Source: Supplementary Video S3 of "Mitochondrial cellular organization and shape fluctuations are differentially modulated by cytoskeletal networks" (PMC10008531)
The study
The authors use cultured, immortalized Xenopus laevis melanocytes, which are large, thin, adherent cells, to ask how the cytoskeleton (microtubules, actin filaments and vimentin filaments) relates to the arrangement, shape and movement of mitochondria. Elsewhere in the paper individual filament networks are perturbed with drugs or a mutant protein; the text places this movie among the untreated control cells.

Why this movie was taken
It is one of three movies used to track the sideways (transversal) motion of mitochondria and of neighbouring microtubules at the same time. Green is EGFP-XTP, a Xenopus tau-like protein stably expressed in these cells, which marks microtubules. Red is MitoTracker Deep Red FM, which marks mitochondria. Single panel, two-colour live confocal imaging; 100 frames at 0.60 frames/s (about 1.7 s apart, about 165 s in all). Pixel size 0.055 µm, so the 256 × 256 pixel field is about 14 µm wide. No clock or scale bar is visible in the frames supplied.

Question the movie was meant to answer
How do the sideways movements of individual mitochondria compare with those of the microtubules next to them over seconds to minutes?

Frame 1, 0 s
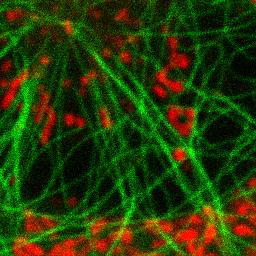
This thin region of an untreated melanocyte holds two mechanically connected systems: microtubules, marked by EGFP-XTP, and mitochondria, marked by MitoTracker. In animal cells generally, kinesins and dynein haul mitochondria along microtubules. The microtubules themselves are bent and shaken sideways by motors, by the surrounding actin and vimentin, and by thermal agitation. A mitochondrion may therefore move sideways because its neighbouring microtubule carries it, because the mesh around it pushes it, or because it fluctuates within its own pocket of cytoplasm. Tracking both together over seconds tests how tightly they are coupled.

At this moment the cell has a well-developed network: thick tracks, probably several microtubules side by side, run through a mesh of fainter ones, many of them curved, which suggests they are under lateral load. The mitochondria are mostly separate dots and short rods, about 0.5 µm wide and up to roughly 2 µm long, with one closed into a ring. Several rods lie parallel to adjacent microtubules, and a round mitochondrion sits between two converging tracks, well placed for comparing their movements. Mitochondria crowd along one edge of the field, perhaps nearer the cell centre, though no nucleus is visible to confirm it. Alignment suggests attachment or confinement, but only motion can show whether they move together.

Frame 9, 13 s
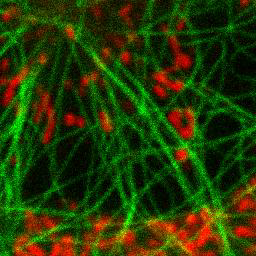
The thin mesh between the tracks is being deformed much faster than the tracks themselves, and the mitochondria are following the network only in part. Beside the ring-shaped mitochondrion, fine microtubules bend, open their curves and cross at new points within 13 s, and a straight one becomes clear from about 7 s. Motor forces probably slide and buckle them, since growth alone would not shift existing curves sideways.

The thick tracks shift sideways by no more than about 0.05 µm and the round mitochondrion between them by about 0.1 µm the same way, too little to establish coupling. The ring becomes less triangular as the microtubule along its flank moves away, and from about 5 s the side opposite its apex thins to roughly 60% of the brightness of the rest, suggesting that the membrane yields to local contacts.

One small mitochondrion instead advances about 1.1 µm along the thick bundle near the field's edge, at roughly 0.09 µm/s: probably motor transport, with little sideways displacement.

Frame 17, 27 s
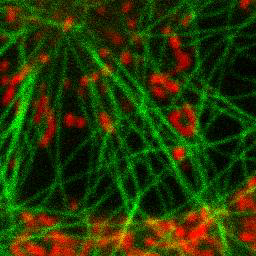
The thick tracks are not rigid rails after all: one of the two beside the round mitochondrion is coming apart. From about 18 s its far end, toward the crowded mitochondria, separates into strands, and by 27 s one strand has bent 0.3-0.4 µm toward its partner track while the remainder has dimmed. Motors pulling unequally on parallel microtubules, or lost cross-links, could separate them; tilting out of focus may account for part of the dimming.

The round mitochondrion drifts only about 0.1 µm sideways the same way, and slightly more than that lengthwise; the faint one just beyond it scarcely moves. Coupling therefore looks local and partial, probably because each organelle is also held by its own surroundings.

The ring-shaped mitochondrion rounds further and its central opening becomes clearer, while the three rods beside it pack together, so mitochondria also change shape and spacing without following a single track. In the open mesh, a bowed microtubule straightens and its crossing point shifts, as if lateral load were released.

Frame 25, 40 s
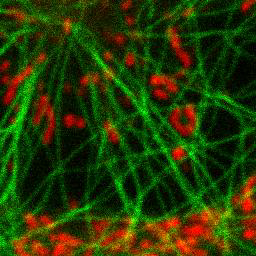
The splayed track beside the round mitochondrion is rearranging again, and the mitochondrion is not carried with it. The strand that had bowed toward its partner loses that curve between 28 and 32 s. By 38-40 s, straighter strands fan out, one reaching roughly half a micron farther from the partner track, yet the mitochondrion stays within about 0.1 µm of its 27 s position. The earlier shared drift therefore did not reflect a firm attachment to this strand; surrounding cytoskeleton or the steadier partner track probably holds the organelle.

Elsewhere, a short rod advances about 0.5 µm along its adjacent microtubules toward the crowded mitochondria, mostly lengthwise, as expected of slow motor transport. Beyond the ring, microtubules become more arched, probably buckling under motor forces, while the ring hardly moves. The kinked mitochondrion near the packed rods straightens into a slimmer, smoother rod, suggesting tension or relief from bending; fusion of its segments cannot be established.

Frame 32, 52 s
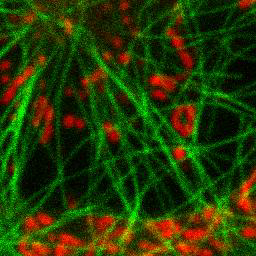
The splayed track beside the round mitochondrion is closing up again, so its separation was reversible. Its strands still fan out until about 48 s, then draw together into one thicker bundle by 50-52 s. Motors or cross-linkers may be zipping neighbouring microtubules together, or the surrounding mesh may be squeezing them. The mitochondrion again stays within about 0.1 µm, strengthening the case that something other than this track holds it.

The paired mitochondria in the open mesh behave similarly: microtubules near them bend and their crossing slides about 0.7 µm toward the crowded mitochondria, while the pair barely moves. A sliding crossing can exaggerate the displacement of either filament.

Along the ring, a microtubule that was arched becomes straight by 50-52 s, close to the ring's flank, and the ring narrows slightly, consistent with lateral contact; its thin far side fills in again, so that thinning was reversible. The long rod beyond it becomes beaded, with a gap visible by 52 s. That could be constriction, early fission or part of the rod leaving focus; two separate organelles are not established.

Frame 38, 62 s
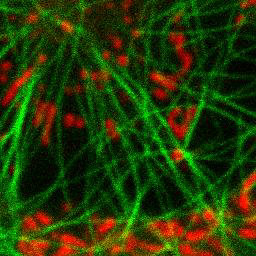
The ring-shaped mitochondrion is being reshaped and pushed aside together with a neighbouring microtubule, the clearest sideways coupling so far. The microtubule along its flank pivots: its end near the round mitochondrion sweeps about 0.4-0.5 µm toward the ring while the far end shifts much less. The ring, oval at 52 s, becomes triangular from about 55 s, with one side lying straight along that microtubule, and its side opposite the apex thins again. Its centre moves about 0.2 µm the same way, about as far as the microtubule beside its middle, while the paired mitochondria across the mesh hardly move. The load therefore probably both displaces and deforms the organelle.

The round mitochondrion shifts only about 0.1 µm, although the closing track beside it comes roughly 0.2 µm nearer, narrowing its pocket.

In the mesh, two strands that merged into a Y near the crowded mitochondria begin to part after 57 s: one straightens while the other dims near the junction, through unzipping, sliding or defocus.

The beaded rod beyond the ring is continuous again by 62 s, so the earlier gap was probably transient constriction or defocus, not completed fission.

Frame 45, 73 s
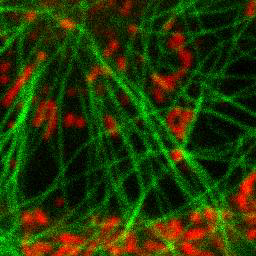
The small mitochondrion near the crowded edge now moves sideways independently of its nearest microtubule. It sits at the side of a thin filament until about 70 s, then shifts roughly 0.4 µm away from it, mostly by 73 s, while the filament's junction with its neighbours hardly moves. Loss of a tether or a push from the mesh could explain this; the motor or filament responsible is not visible.

Nearby, an arched microtubule dims and changes curvature from about 67 s, through bending, defocus or perhaps depolymerization. Two mitochondria beside it, clearly apart at 65-67 s, move together by 70 s as one turns more upright; contact does not establish fusion.

The ring stays triangular, but its opening narrows and the thin side opposite its apex fills in by about 72 s. The microtubule along its flank stays close, consistent with continuing compression, though swelling or tilt is possible. The round mitochondrion still moves less than 0.1 µm. The Y in the mesh keeps one fork, its branch point about 0.4 µm farther from the crowded edge, while the arm that dimmed earlier remains faint.

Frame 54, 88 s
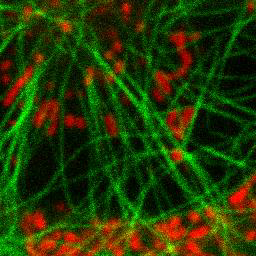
The microtubules beside the two best-tracked mitochondria swing and realign again, but those organelles still deform or hold position rather than travel. A filament leading away from the round mitochondrion lies nearly horizontal at 77 s; by 87-88 s a straight, bright segment there points obliquely, its far end roughly half a micron nearer the crowded edge, if it is the same filament. The mitochondrion moves less than 0.1 µm.

Along the ring's flank, the microtubule becomes part of one long straight line by 87-88 s, probably by aligning with a second filament under tension. The ring keeps its place, but its side opposite the apex, intact at 77-83 s, fades from about 85 s, leaving a V. That side has thinned and refilled twice before, so this may be another reversible thinning, local opening or defocus, with breakage not established.

Other mitochondria change shape more. The bent one at the edge becomes a teardrop with a thin tail after 80 s, as if pulled, and the kinked chain's lower lobe turns upright. In the mesh, the Y loses its bright stem, and its arms now meet over 1 µm nearer the crowd, through sliding or a change of filament partners.

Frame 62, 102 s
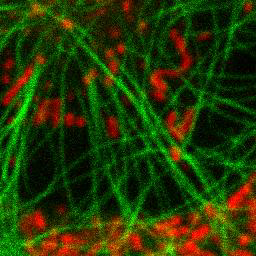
The kinked mitochondrion now changes most, remodelling largely by itself. Its side fragment, touching the upper end at 88-90 s, is separate from about 93 s and ends roughly 0.5 µm farther away. This may be fission or two touching organelles parting; no earlier continuity is proven. The remaining body becomes a smoother S by 97-102 s, its lower bend shifting sideways, perhaps as motors or local tethers pull on parts of it.

The long straight line beside the former ring comes apart into two offset filaments by 102 s, supporting the idea that it was two aligned microtubules. The mitochondrion's open V persists and becomes clearer, making local opening more likely, though a thin or out-of-focus bridge could remain. It hardly travels.

Beside the round mitochondrion, the track facing the open mesh straightens: its stretch beyond the organelle draws about 0.2 µm toward its partner and the faint filaments between them clear away, probably through bundling or restored tension. The organelle shifts only about 0.1 µm and elongates slightly along the tracks, suggesting confinement. The teardrop thickens along its tail from about 95 s into a more uniform rod, so its pulled shape was reversible.

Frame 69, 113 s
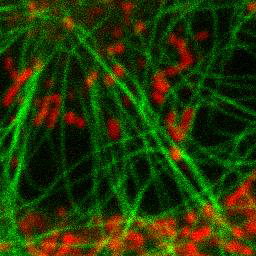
One mitochondrion near the crowded edge abruptly loses nearly half its MitoTracker signal: it is bright and compact at 102 s, then dims by about 45% and becomes rounder by 107 s, while its neighbours keep their brightness. Sudden loss of membrane potential could release dye and round the organelle, but tilt or defocus of this single mitochondrion is possible.

The two tracks beside the round mitochondrion draw slightly closer, again without carrying it. The track away from the open mesh shifts up to about 0.1 µm toward its partner, most at its far end, and a clearer, brighter segment reaches the crowded mitochondria by 112-113 s, through bundling or refocusing. The round mitochondrion moves less than 0.1 µm.

The open V also stays put, its long arm straightening slightly even as the microtubule along that flank becomes faint and less continuous. Continued contact with that filament therefore seems unnecessary to hold its shape.

The kinked mitochondrion folds up instead: its lower bend shifts about 0.4 µm, its lower lobe becomes compact and its middle narrows by 112-113 s. Beside the thick bundle across the open mesh, two parallel rods form an arch around a clearer gap from about 110 s; contact or a real connection is possible.

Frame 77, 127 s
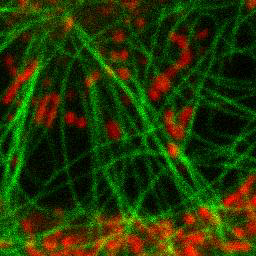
The round mitochondrion now makes its largest excursion so far, but it slides lengthwise between its tracks rather than moving sideways with them. It is steady until about 120 s, then runs roughly 0.4 µm away from the crowded mitochondria by 125 s, at about 0.1 µm/s, and recoils by about 0.15 µm by 127 s; its sideways position changes by no more than about 0.1 µm. The faint mitochondrion just beyond it stays in place, so the pair is not carried as a unit. A brief motor pull against an elastic tether would explain a run with recoil, though neither is visible.

Meanwhile the track away from the open mesh leans 0.1-0.3 µm toward its partner, most at its far end, and both bright far ends fray into a diffuse fan near the crowded mitochondria, probably through loss of bundling or anchorage there. The organelle does not follow this sideways swing.

A microtubule again forms a long straight line along the V's flank. The adjacent arm shortens and thickens, but the V stays open and nearly in place, consistent with local pressure or tilt.

The kinked mitochondrion unfolds: its lower lobe swings into line and a bulge rounds up beside a narrow neck, probably as tension or internal contents redistribute; division is not established. The arched rods keep their gap, so the arch is stable.

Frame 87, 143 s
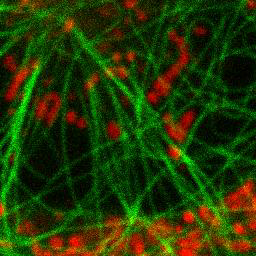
The thick track beside the round mitochondrion now kinks abruptly, and the organelle does not follow. The track still runs straight down to the mitochondrion at 140 s. By 143 s its middle turns sharply, its crossing with the mesh lies roughly 0.7 µm toward the open mesh, and the stretch beyond is diffuse. So fast a change suggests that a bundle lost tension or cross-links, or that motors buckled it. The mitochondrion moves only 0.1-0.2 µm over the interval, nearly all of it the end of its lengthwise recoil by 130 s. The partner track on its other side straightens and brightens, so probably holds it in place.

The V behaves differently: the microtubule on its flank bows away near 140-143 s and the adjacent arm tilts outward with it, widening the V, consistent with contact or released pressure.

The kinked mitochondrion's narrow neck fills out into a smoother rod, so the constriction was reversible. The arched rods keep their shape around the gap throughout, which weakens the idea of simple passing contact. Two small touching mitochondria part between 140 and 143 s; fission cannot be established.

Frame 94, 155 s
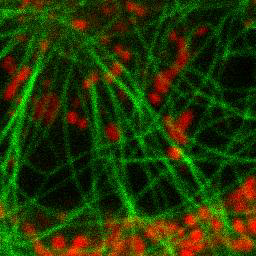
The kinked track beside the round mitochondrion straightens again, so the buckle was reversible, and once more the organelle stays within about 0.1 µm. The kink persists until about 147 s. By 150-152 s several nearly parallel strands run obliquely toward the mitochondrion, probably as tension returns or motors realign the bundle.

The V follows this track more closely: its adjacent arm and base draw out along the straightened strands, leaving a lopsided Y, consistent with local contact guiding its shape.

In the mesh, the microtubule Y comes apart after 147 s. One arm thickens while the other meets it less clearly, and a straight filament spans the gap by 152 s, through sliding, growth or movement into focus.

A two-lobed mitochondrion at the crowded edge becomes two bodies by 150 s, through fission or parting of neighbours. Two small mitochondria separate at 143 s touch by 150 s, so apparent separation need not mean division. The arched rods lose about a third of their MitoTracker signal between 153 and 155 s, all limbs together and without changing outline, while the paired mitochondria beside them stay bright. Such a fade suggests sudden loss of membrane potential in one connected organelle, though sinking out of focus is not excluded.

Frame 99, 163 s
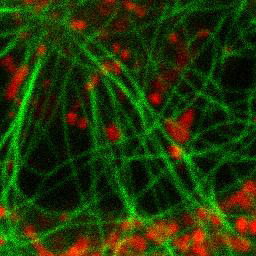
Mitochondria are losing MitoTracker signal one by one, the most abrupt change of this interval. The kinked mitochondrion's middle falls to roughly half its brightness from 160 to 163 s, at the same moment along more than 3 µm and without losing its outline, while the bodies touching its ends stay bright. The arched rods, already fading, reach about a quarter of their earlier signal, and one crowded mitochondrion dims alongside; the V, the pair and the round mitochondrion do not. Sudden loss of membrane potential, perhaps light-induced, best fits whole organelles fading separately, although local defocus remains possible. Spontaneous transient depolarization of single mitochondria is known from many organisms (PMC8278022). The bright end bodies are then probably separate organelles.

The frayed track ends beyond the round mitochondrion draw together again, and the organelle shifts no more than about 0.1 µm. From about 158 s the two flanking tracks meet in a brighter, narrower bundle at the crowded mitochondria, probably through motor or cross-linker zipping. A filament that ran obliquely into this junction is bowed by 160 s, and others nearby arch away from the crowd.

The V stays in place while its flank-side arm broadens and its gap partly fills, by shape change or tilt. Two mitochondria on a thick track become one elongated profile by about 160 s, but fusion is not established.

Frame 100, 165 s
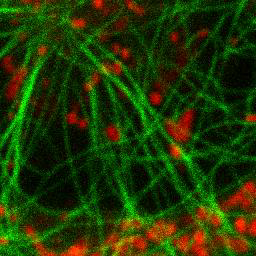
The cell brings a mitochondrion into this region lengthwise, while the well-tracked organelles barely move sideways. Only its tip was visible at the field's edge beside the V at 163 s; by 165 s its leading end has advanced about 0.5 µm beside a neighbouring microtubule, roughly 0.3 µm/s. Motor transport is likely, but a single frame interval cannot exclude a brief push or the organelle coming into focus.

The V's cleft becomes clearer again, so its partial filling was probably brief shape change or tilt. Filaments fanning from its base curve and fade slightly, through bending or defocus, without shifting the V's position. The round mitochondrion moves less than 0.1 µm between tracks that still converge, and the kinked mitochondrion's middle dims a little further, showing no recovery. Final positions therefore still favour local confinement with intermittent coupling; the newcomer shows that lengthwise transport can be fast while neighbours stay nearly still.

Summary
Microtubule bundles and mitochondria share a crowded, elastic cytoplasm. Motors, cross-linkers and the surrounding mesh probably move the microtubules, while the mitochondria are partly tethered or confined. The bundle beside the round mitochondrion splayed at 18-27 s and rezipped by 52 s; the tracks frayed near 127 s, and the partner track kinked at 143 s and straightened by 152 s. The round mitochondrion stayed within a sideways band of about 0.3 µm throughout. Its largest excursion, about 0.4 µm at 120-125 s with recoil by 130 s, was lengthwise, between the tracks. By 165 s it lay about 0.3 µm lengthwise but only 0.1-0.15 µm sideways from its start, whereas its flanking tracks had drifted about 0.3 µm sideways the same way. The ring-shaped mitochondrion was flattened and pushed about 0.2 µm by a microtubule at 52-62 s, and appeared as a V from about 88 s. Lengthwise motion continued separately: one small mitochondrion advanced 1.1 µm by 13 s, and a newcomer probably entered at 165 s.

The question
The movie answers partly. Sections of microtubule commonly swung 0.3-0.7 µm while the round mitochondrion beside them moved 0.2 µm or less (27, 40 and 143 s), so it did not simply ride the nearest filament. Coupling was nevertheless present at small amplitude. Over seconds, the round mitochondrion's sideways jitter (about 0.03 µm) correlated with that of the track facing the open mesh (r about 0.6) and less with the other track (about 0.4), but not with the paired mitochondria across the mesh (about 0.1), so the shared jitter was not whole-field movement. Over minutes it followed the tracks' drift in direction but covered about half the distance or less. The ring gives the clearest case of a pivoting microtubule and a mitochondrion moving aside together. These come from few organelles in one optical plane, and bundles changed partners and focus, so more paired trajectories are needed.

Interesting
First, the ring's side opposite its apex thinned and refilled repeatedly (thin at 5-47 s and 53-67 s, intact near 52 s and 72-83 s) before it stayed open as a V. A weak or barely closed joint there is likely (moderate confidence; a thin or defocused bridge could remain). Fast z-stacks with an outer-membrane marker, with and without mild nocodazole, would test whether microtubule pressure opens it.

Second, the centre of the paired mitochondria stayed within about 0.15 µm throughout, although nearby filaments bent; the pair only turned by roughly 15 degrees. Something unlabelled, perhaps vimentin or actin, may anchor it (the stability is clear, the anchor a guess). Labelling vimentin and actin, then disrupting each, should show which releases it.

Third, single mitochondria lost MitoTracker abruptly within about 5-10 s: one at 102-107 s, the arched rods from 153 s and the kinked mitochondrion's middle from 160 s. Each faded along its whole length together, with little change of outline in the last two, while touching or nearby organelles stayed bright. Sudden depolarization, possibly light-induced, is the likeliest reading, over tilting out of focus (moderate confidence). Volumetric imaging with TMRM and a potential-independent matrix protein, at two light doses, would separate these.

